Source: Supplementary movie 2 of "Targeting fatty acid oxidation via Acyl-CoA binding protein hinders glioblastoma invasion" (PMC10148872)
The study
The authors lower the level of Acyl-CoA binding protein (ACBP, a small cytosolic protein that binds fatty acyl-CoAs and carries them towards mitochondria) in human glioblastoma cells, and test whether this affects cell migration and invasion in culture and in mouse xenografts.

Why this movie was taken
It is the knockdown half of a scratch assay; a separate movie shows cells given control siRNA. LN229 human glioblastoma cells were transfected with ACBP-targeting siRNA. At confluency (day 6 after transfection) a 200 µl pipette tip was used to scratch the layer and make an empty area. Nuclei are stained with Hoechst 33342 (shown in grey/white); cell bodies are not labelled. Single panel, time-lapse on a Zeiss Axio Observer system. The legend gives one image every 10 min for 10 h in total, but the file has 77 frames, more than that implies, so exact frame times are unsure. No clock or scale bar is visible in the frames supplied.

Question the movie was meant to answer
How do the ACBP-knockdown cells at the edge of the scratch behave over time, and how does the empty area change, if at all?

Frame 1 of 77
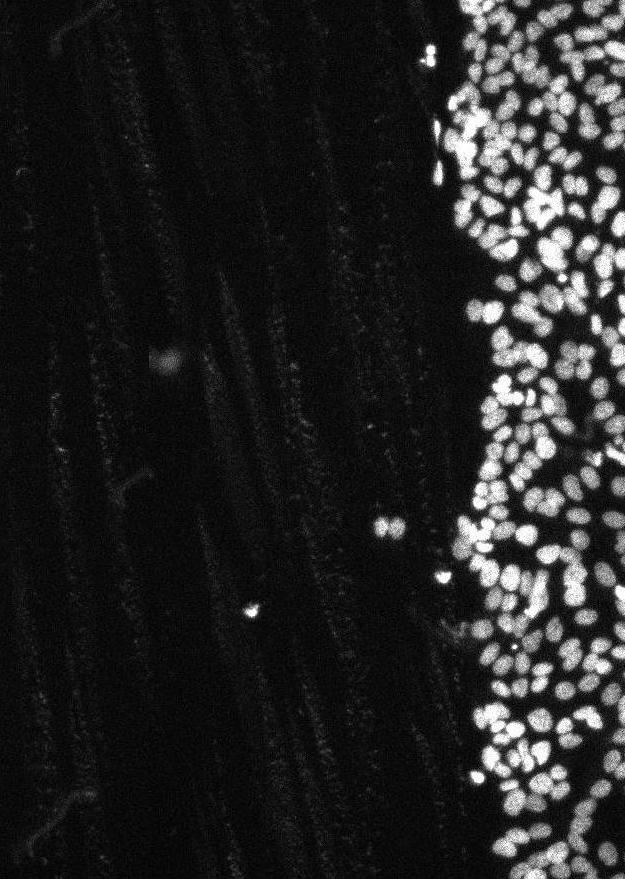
These LN229 glioblastoma cells form a confluent sheet that has just lost its neighbours on one side. In wounded cultures generally, cells facing free space polarise: Rac-driven actin pushes lamellipodia forward, integrin adhesions grip the substrate, and myosin pulls the cell body and nucleus along. Glioma cells often advance as loosely connected individuals rather than as a tight epithelial sheet. ACBP normally binds long-chain acyl-CoAs and helps supply them for mitochondrial β-oxidation, so its knockdown tests whether this fatty-acid handling supports motility, perhaps through ATP supply. Hoechst reports only nuclei, so protrusions could already extend beyond the visible front.

At the start, the sheet is densely packed, with oval nuclei nearly touching and some overlapping, and it ends in an abrupt, uneven margin. The cleared area is almost cell-free, with faint streaks along the scratch that probably mark the tip's path. A few small, very bright or fragmented nuclei there probably belong to damaged or dying cells, while a pair of rounder nuclei may be survivors. Two thin nuclei just outside the margin were probably stretched by the scrape. No directed migration can be judged yet; the test is whether edge nuclei advance, and whether followers move with them. Only one wound margin is in view, so full closure cannot be assessed.

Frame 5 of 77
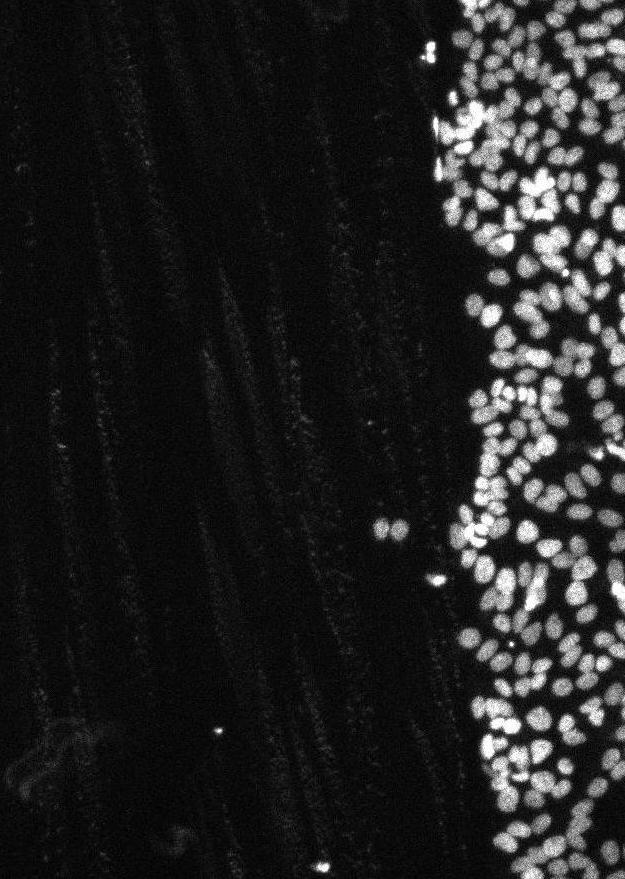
The knockdown cells at the margin have begun to move into the free space, so losing ACBP has not abolished the early wound response. The advance is small and patchy: several edge nuclei, in the upper bulge and lower along the front, have shifted outward by roughly half a nuclear diameter, while others have barely moved. Nuclei just behind the front look slightly less crowded, consistent with the sheet relaxing and spreading as neighbours are released. Probably lamellipodia are forming ahead of these nuclei, but Hoechst cannot show them.

The two thin nuclei stay put while the sheet comes up to them, which fits scraped, non-motile cells. In the gap, the paired nuclei hold their position but separate slightly; they could be recent daughters. One condensed fragment slides steadily along the gap, passively carried rather than crawling, and a bright nucleus at the lower margin stretches and then disappears, probably a dead cell detaching. Whether this pace is slower than normal needs the control movie.

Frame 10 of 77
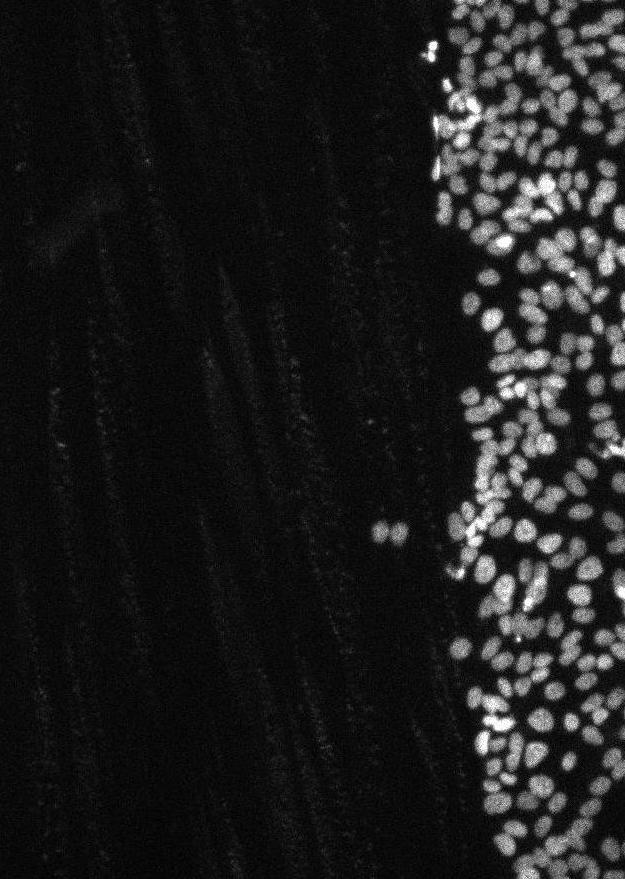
The knockdown cells keep creeping into the free space, still slowly and unevenly. Several edge nuclei, at the lower part of the upper bulge and along the middle and lower front, move outward by about a third to half a nuclear diameter, while some neighbours stay put. These leaders keep their followers close, and no cell breaks away from the sheet. This fits cells spreading and crawling out of a crowded layer, with traction probably still working at low ACBP. Relief of crowding alone could explain so small a displacement, so sustained directed migration is not yet shown.

The paired nuclei in the gap hold both position and spacing, so the slight separation noted earlier has not continued; they could be two daughters or one binucleate cell. A condensed, crescent-shaped body near the front reaches the edge cells, most likely a loosely attached dying cell, perhaps tugged by unseen protrusions. Nuclei dim together across the sheet, more likely imaging or bleaching than altered chromatin.

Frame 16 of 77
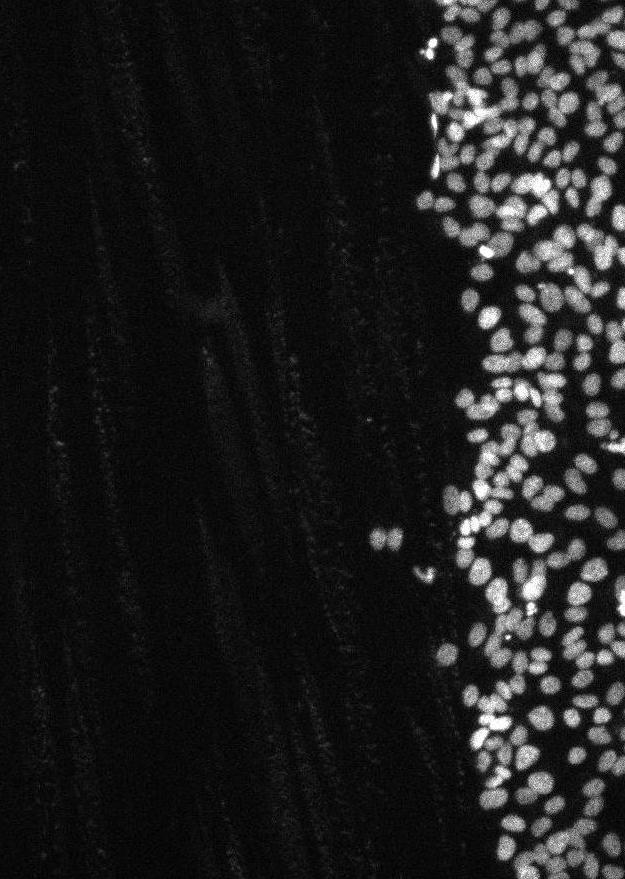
The knockdown cells keep moving, but not all of them into the gap: a few edge cells crawl outward, one slides along the margin, and much of the front barely advances. At the lower corner of the upper bulge, one nucleus leads by about a nuclear diameter. Lower down, a protruding edge nucleus moves out by about two-thirds of a diameter and its follower comes with it. The longest path belongs to a large, dim nucleus at mid-front, level with the paired nuclei: it travels more than a diameter almost parallel to the margin, past its crowded neighbours, so traction here is not aimed at the free space. This makes active crawling more likely than simple relief of crowding, although pressure from behind could still contribute. Most of the cleared area stays empty, and slow motility can be blamed on low ACBP only against the control.

The paired nuclei in the gap stay together and drift only slightly, so these survivors show little migration. The crescent-shaped body leaves the edge and wavers back and forth, changing outline. That fits a dying cell loosely tethered and tumbling, and weakens my suggestion that edge cells were tugging it. Inside the sheet, small bright fragments separate from an elongated nucleus, possibly another cell dying.

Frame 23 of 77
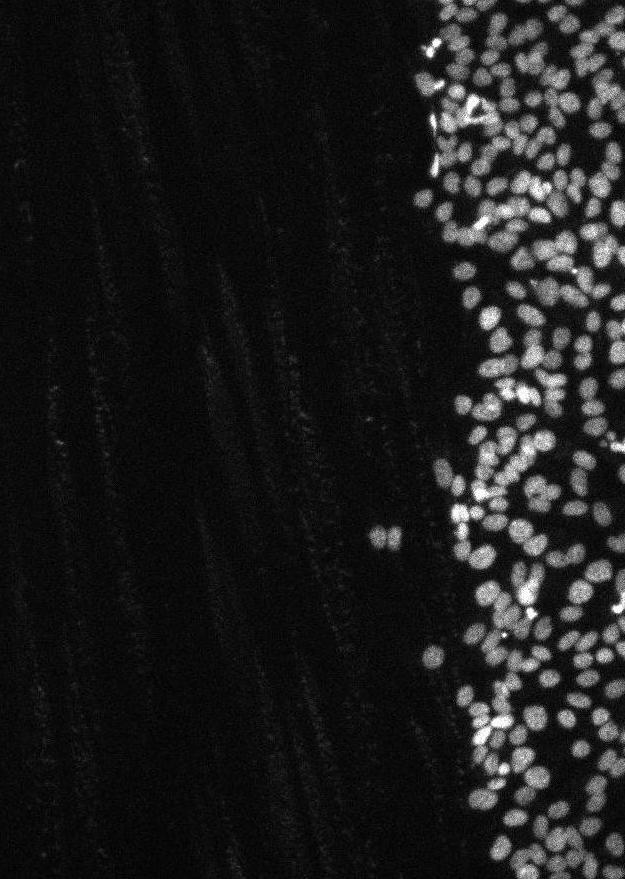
The knockdown cells still crawl, but the front now advances through scattered individuals rather than as a united sheet. The leading cell on the lower front moves outward by roughly another half to two-thirds of a nuclear diameter while the nucleus behind it barely advances, so the follower seen earlier is no longer keeping pace. Outward movement away from its neighbours favours self-generated traction over pushing from behind, although unseen cytoplasm may still connect them.

Other edge cells differ in direction: one just below the upper bulge moves outward, another mid-front shifts mostly along the margin, and the bulge's former leader stalls. Near the top, a nucleus emerges past the immobile thin nuclei. Such uneven steering suggests weak coordination, which is common in glioma cells and not necessarily caused by low ACBP.

The paired nuclei still show almost no migration. The crescent-shaped body reaches the margin again and then disappears, consistent with a loosely held dying cell detaching. Most of the gap remains empty.

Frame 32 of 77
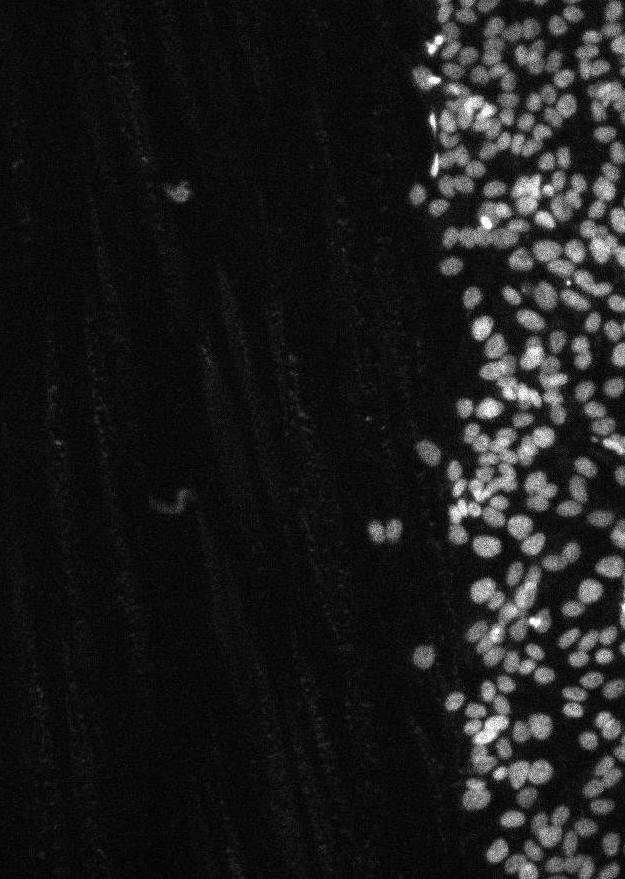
The knockdown cells keep invading the gap as a few individuals, and the lead changes hands. The mid-front cell that earlier moved mostly along the margin now turns outward: its nucleus travels about one diameter on a diagonal and pulls away from its neighbour. The lower leader slows to less than half a diameter, while the nearest edge nucleus below moves out by a similar amount. One cell just below the upper bulge also advances, but its neighbour stays put. Such uneven pacing probably reflects each cell's own cycles of protrusion and adhesion turnover, with little mechanical coupling, so low ACBP permits crawling without the front advancing far.

The paired nuclei tilt slightly and return without net travel, so their isolation from the sheet has not prompted migration. The curved, smeared bodies in the gap appear, jump and vanish between frames, fitting floating dead cells or DNA debris blurred by motion, not invading cells.

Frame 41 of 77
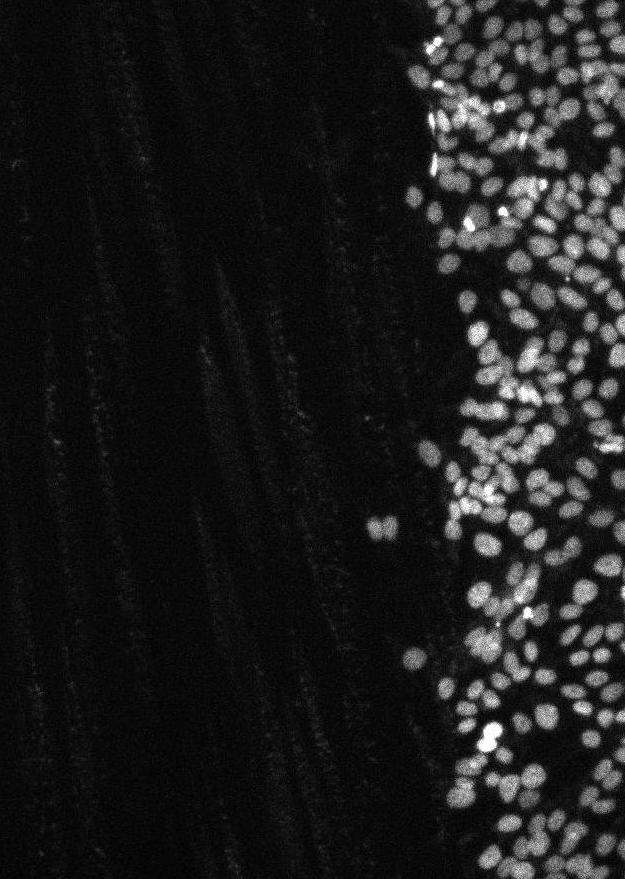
The knockdown cells still crawl out singly and slowly, while more cells inside the sheet appear to be dying. The mid-front leader, which had just travelled about a diameter, stalls. The lower leader gains less than half a diameter, and an edge cell below it and another near the bottom each move about two-thirds. This stop-and-go pattern again suggests independent protrusion and adhesion cycles rather than a united push.

Just behind the lower front, two adjoining nuclei brighten gradually, then abruptly become compact, smooth and intensely Hoechst-bright. This suggests chromatin condensation in apoptosis; mitosis is less likely because both nuclei were already separate. More compact bright bodies appear in the upper bulge, and a small fragment appears beside an already bright nucleus deeper in the sheet. ACBP loss, crowding or Hoechst phototoxicity could each contribute, and cell loss would leave less pressure and fewer followers for the front.

The paired nuclei draw together until touching, without migrating, which weakens the idea of daughters moving apart.

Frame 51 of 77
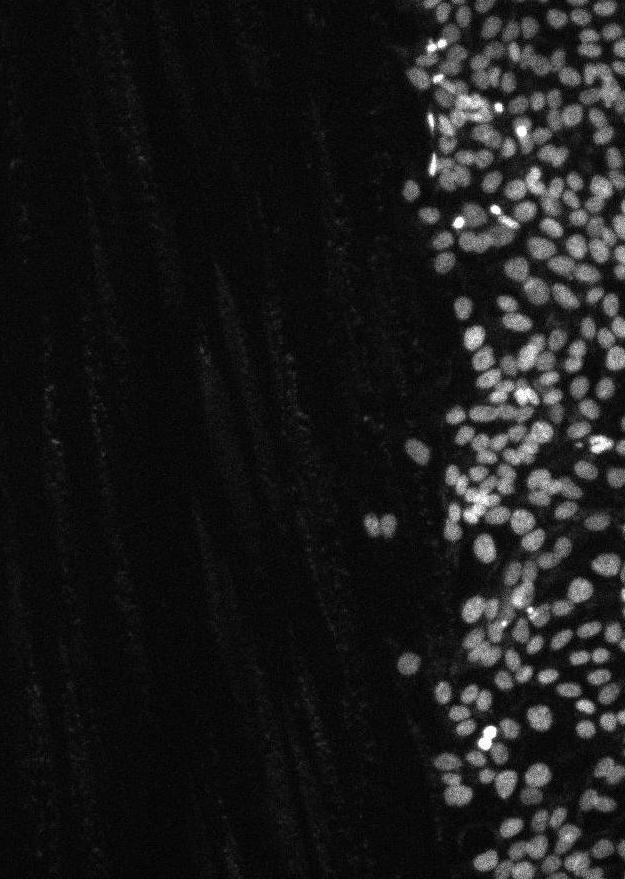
The knockdown cells still advance by uneven, individual crawling. The stalled mid-front leader resumes, its nucleus moving outward by about half a diameter, while the lower leader makes only a small shift. Behind them, a mid-front nucleus emerges from its crowded row by about two-thirds of a diameter, and near the bottom one nucleus travels close to a full diameter with a neighbour partly following. Much of the remaining margin creeps less, so new leaders arise locally, probably where adhesion and protrusion happen to favour them, and the gap stays mostly open.

The two condensed nuclei behind the lower front shrink slightly and stay put, supporting apoptosis over mitosis. In the upper bulge, one nucleus becomes compact and bright; another brightens and then dims, perhaps through division or overlap with another nucleus, so not every bright nucleus is dying.

The paired nuclei part slightly again without migrating, so their earlier contact was only a fluctuation and does not argue against sister nuclei.

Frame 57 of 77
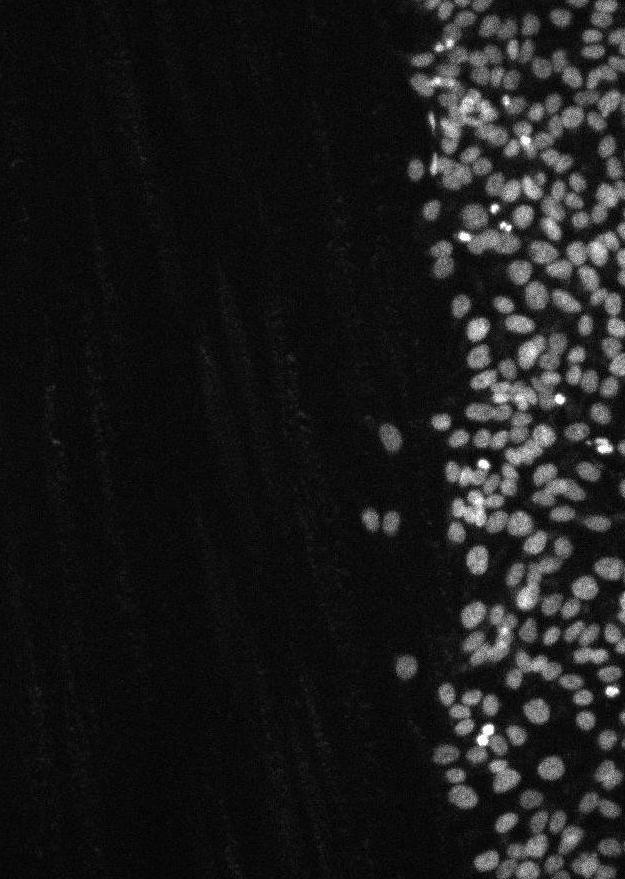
The knockdown cells still move out singly, and the mid-front leader now makes the clearest advance. Its nucleus travels about one and a half ordinary nuclear diameters diagonally into the gap, mostly in the first two-thirds of the interval, and widens its distance from the sheet. Such sustained travel into open space supports self-generated traction, so at least some cells retain directed crawling at low ACBP. In the row behind it, one edge nucleus moves out by roughly three-quarters of a diameter. The lower leader barely moves, while the upper bulge's former leader slides about one diameter along the margin past a stationary thin nucleus without gaining ground, so the front as a whole hardly advances.

Cell death probably continues inside the sheet: an elongated bright body in the bulge breaks into small pieces, as in apoptotic fragmentation. Compact bright bodies appear at mid-front and deeper in the layer. Some do so within one frame, so settling dead cells could also explain them.

The paired nuclei separate slightly without migrating.

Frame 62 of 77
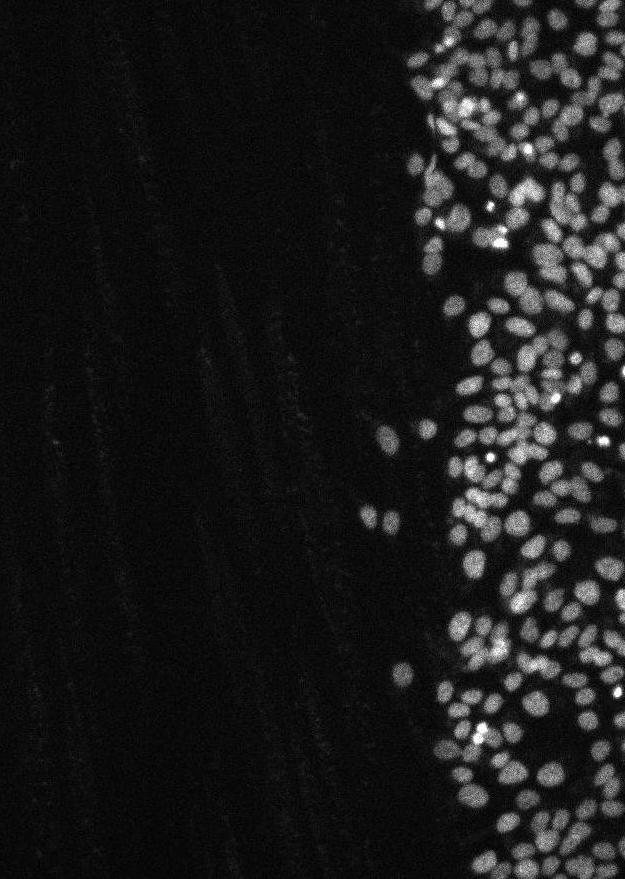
The knockdown cells keep exchanging leaders. The mid-front leader stalls just after its longest run, while the edge cell behind it moves outward by about two-thirds of a nuclear diameter and closes the distance. Its nucleus rounds up and briefly brightens as it goes, so reshaping during crawling or early condensation are both possible.

Two neighbours below the upper bulge move out together by roughly half a diameter, and a nucleus lower on the front by about two-thirds. But one near the bottom slips back toward the sheet, and the lower leader drifts mainly along the margin. Local traction with weak, fluctuating polarity probably explains why crawling yields little net closure. One of the scraped thin nuclei tilts as larger nuclei crowd against it, so it is probably being deformed passively.

Behind the bulge, a nucleus beside bright fragments becomes intensely bright over a few frames, suggesting apoptotic condensation, although mitosis is not excluded. The paired nuclei still do not migrate.

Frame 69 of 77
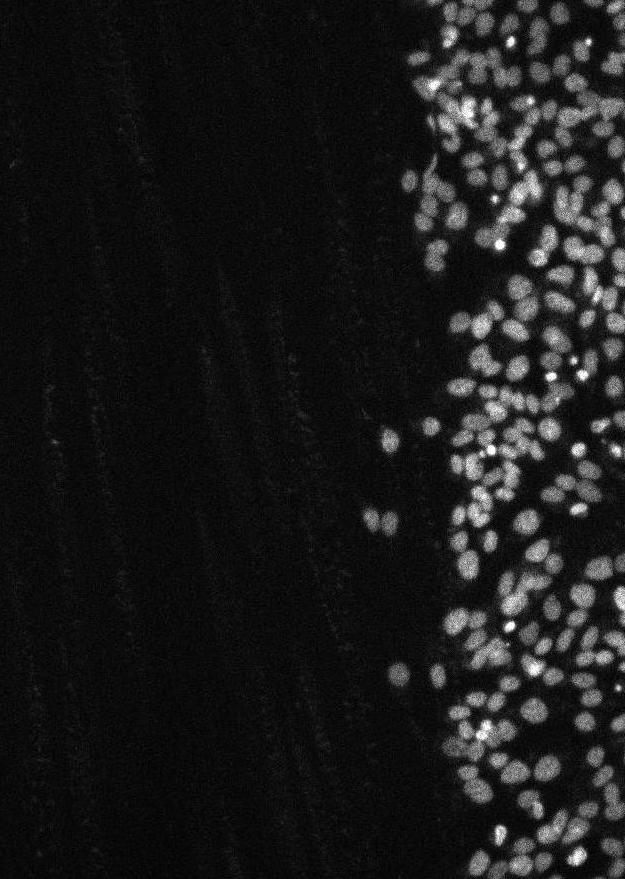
The knockdown cells keep changing direction, and their crawling gains almost no ground. Both mid-front leaders stall, and the second slips back slightly. Its nucleus stays intact, which weakens the early condensation I raised. The foremost nucleus keeps its shape until the last frame, when it abruptly becomes smaller and brighter; cell rounding, early mitosis or early apoptosis could explain this.

Near the lower leader, another edge nucleus separates from its neighbours by up to a diameter, but travels more along the margin than into the gap. The edge cell below the upper bulge also slides along the margin and slightly inward. Motility therefore persists without stable outward polarity, whether or not low ACBP is responsible.

Behind the bulge, the intensely bright nucleus becomes a compact sphere without dividing, favouring apoptosis. New compact bodies appear at mid-front, so death probably continues and may thin the supply of followers. The paired nuclei draw close again without migrating.

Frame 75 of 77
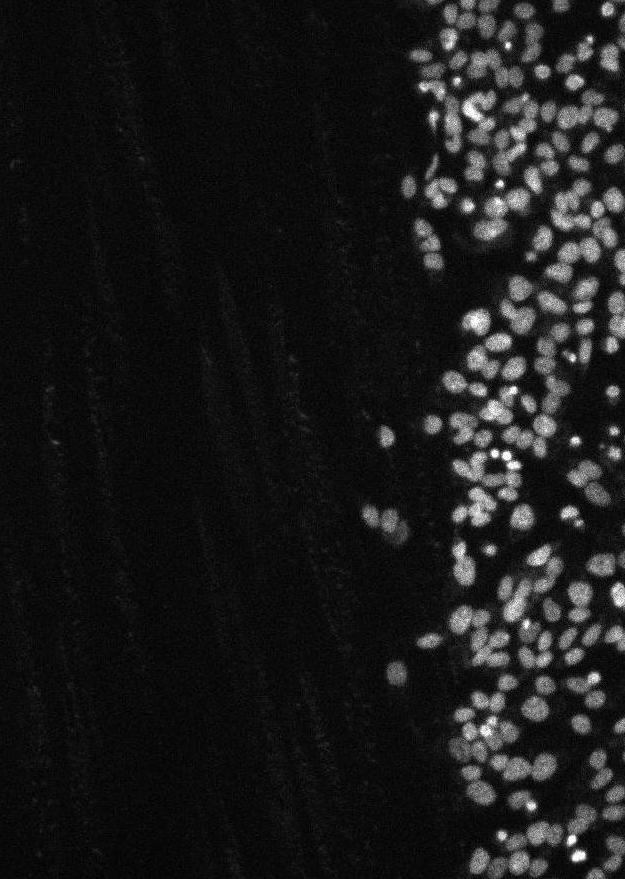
The foremost knockdown cell is probably starting to die. Its nucleus, which shrank and brightened abruptly at the last look, does not recover: it stays clearly brighter than before and keeps contracting, to about 60% of its former area, without dividing. Lasting, progressive compaction favours early apoptosis over mitosis or a passing change of shape, although its brightness is still only that of ordinary nuclei.

The other edge cells remain motile, but their movement does not advance the front. Beside the lower leader, one edge nucleus turns from lying along the margin to pointing across it and steadily travels about one and a half diameters, almost entirely parallel to the margin. The lower leader and the second mid-front leader nearly stall, and a dim nucleus near the bottom draws back toward the sheet. This suggests traction without stable outward polarity. Control cells have also stopped advancing at this stage, however, so the late stall cannot be laid on low ACBP. Below the upper bulge, an edge nucleus slips inward onto its neighbour, so their brightening probably reflects overlap.

A third compact body joins the mid-front cluster, and small bright pieces appear beside the thin nuclei, consistent with continuing death or settling debris. The paired nuclei do not migrate; a dimmer body beside them appears only in the last frame, probably a drifting cell. The gap stays largely open.

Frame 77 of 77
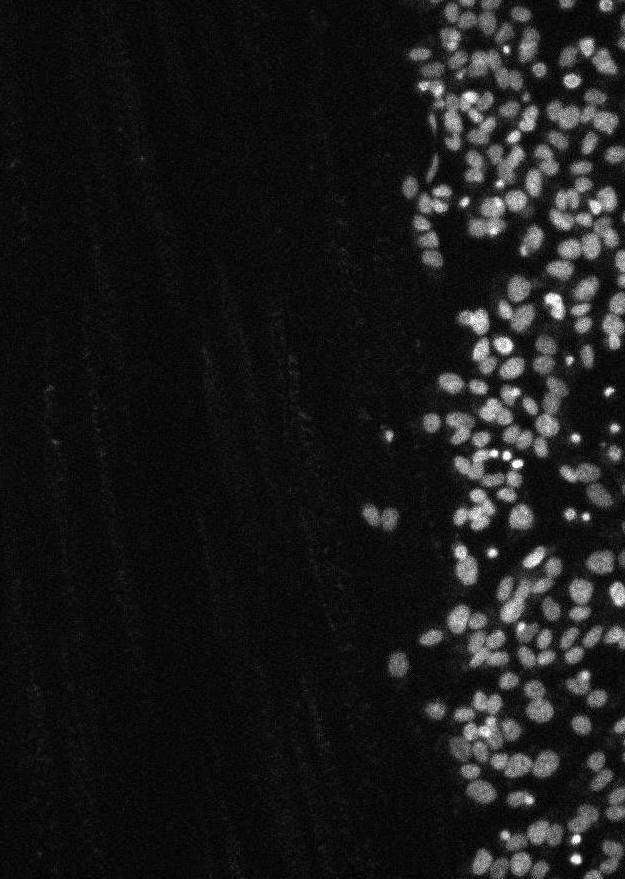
The most advanced knockdown cell now almost certainly dies: the mid-front leader's nucleus, already compacted, collapses to a small, intensely Hoechst-bright body and stays that way through the last two frames. Such lasting condensation without division favours apoptosis. This costs the front its furthest invader in this stretch. The lower leader shifts about half a diameter, mainly along the margin, and its neighbours barely move.

Below the upper bulge, the bright edge nucleus resolves into two partly separated nuclei, supporting overlap. The dim body beside the paired nuclei vanishes, as expected for a drifting cell; a nucleus outside the lower margin appears in the last frame only, so it is probably another drifter rather than an invader.

The gap ends mostly open, the margin having gained only about one nuclear diameter over the whole recording. Cell death is unlikely to be the main reason: most of that gain came in the first half, and the front had already levelled off before most of the condensed bodies accumulated. Weak outward persistence fits better. Nor is the death peculiar to low ACBP, because in the control movie nearly all nuclei shrink and many condense by the same frame, so stain, light or culture conditions common to both are likely contributors.

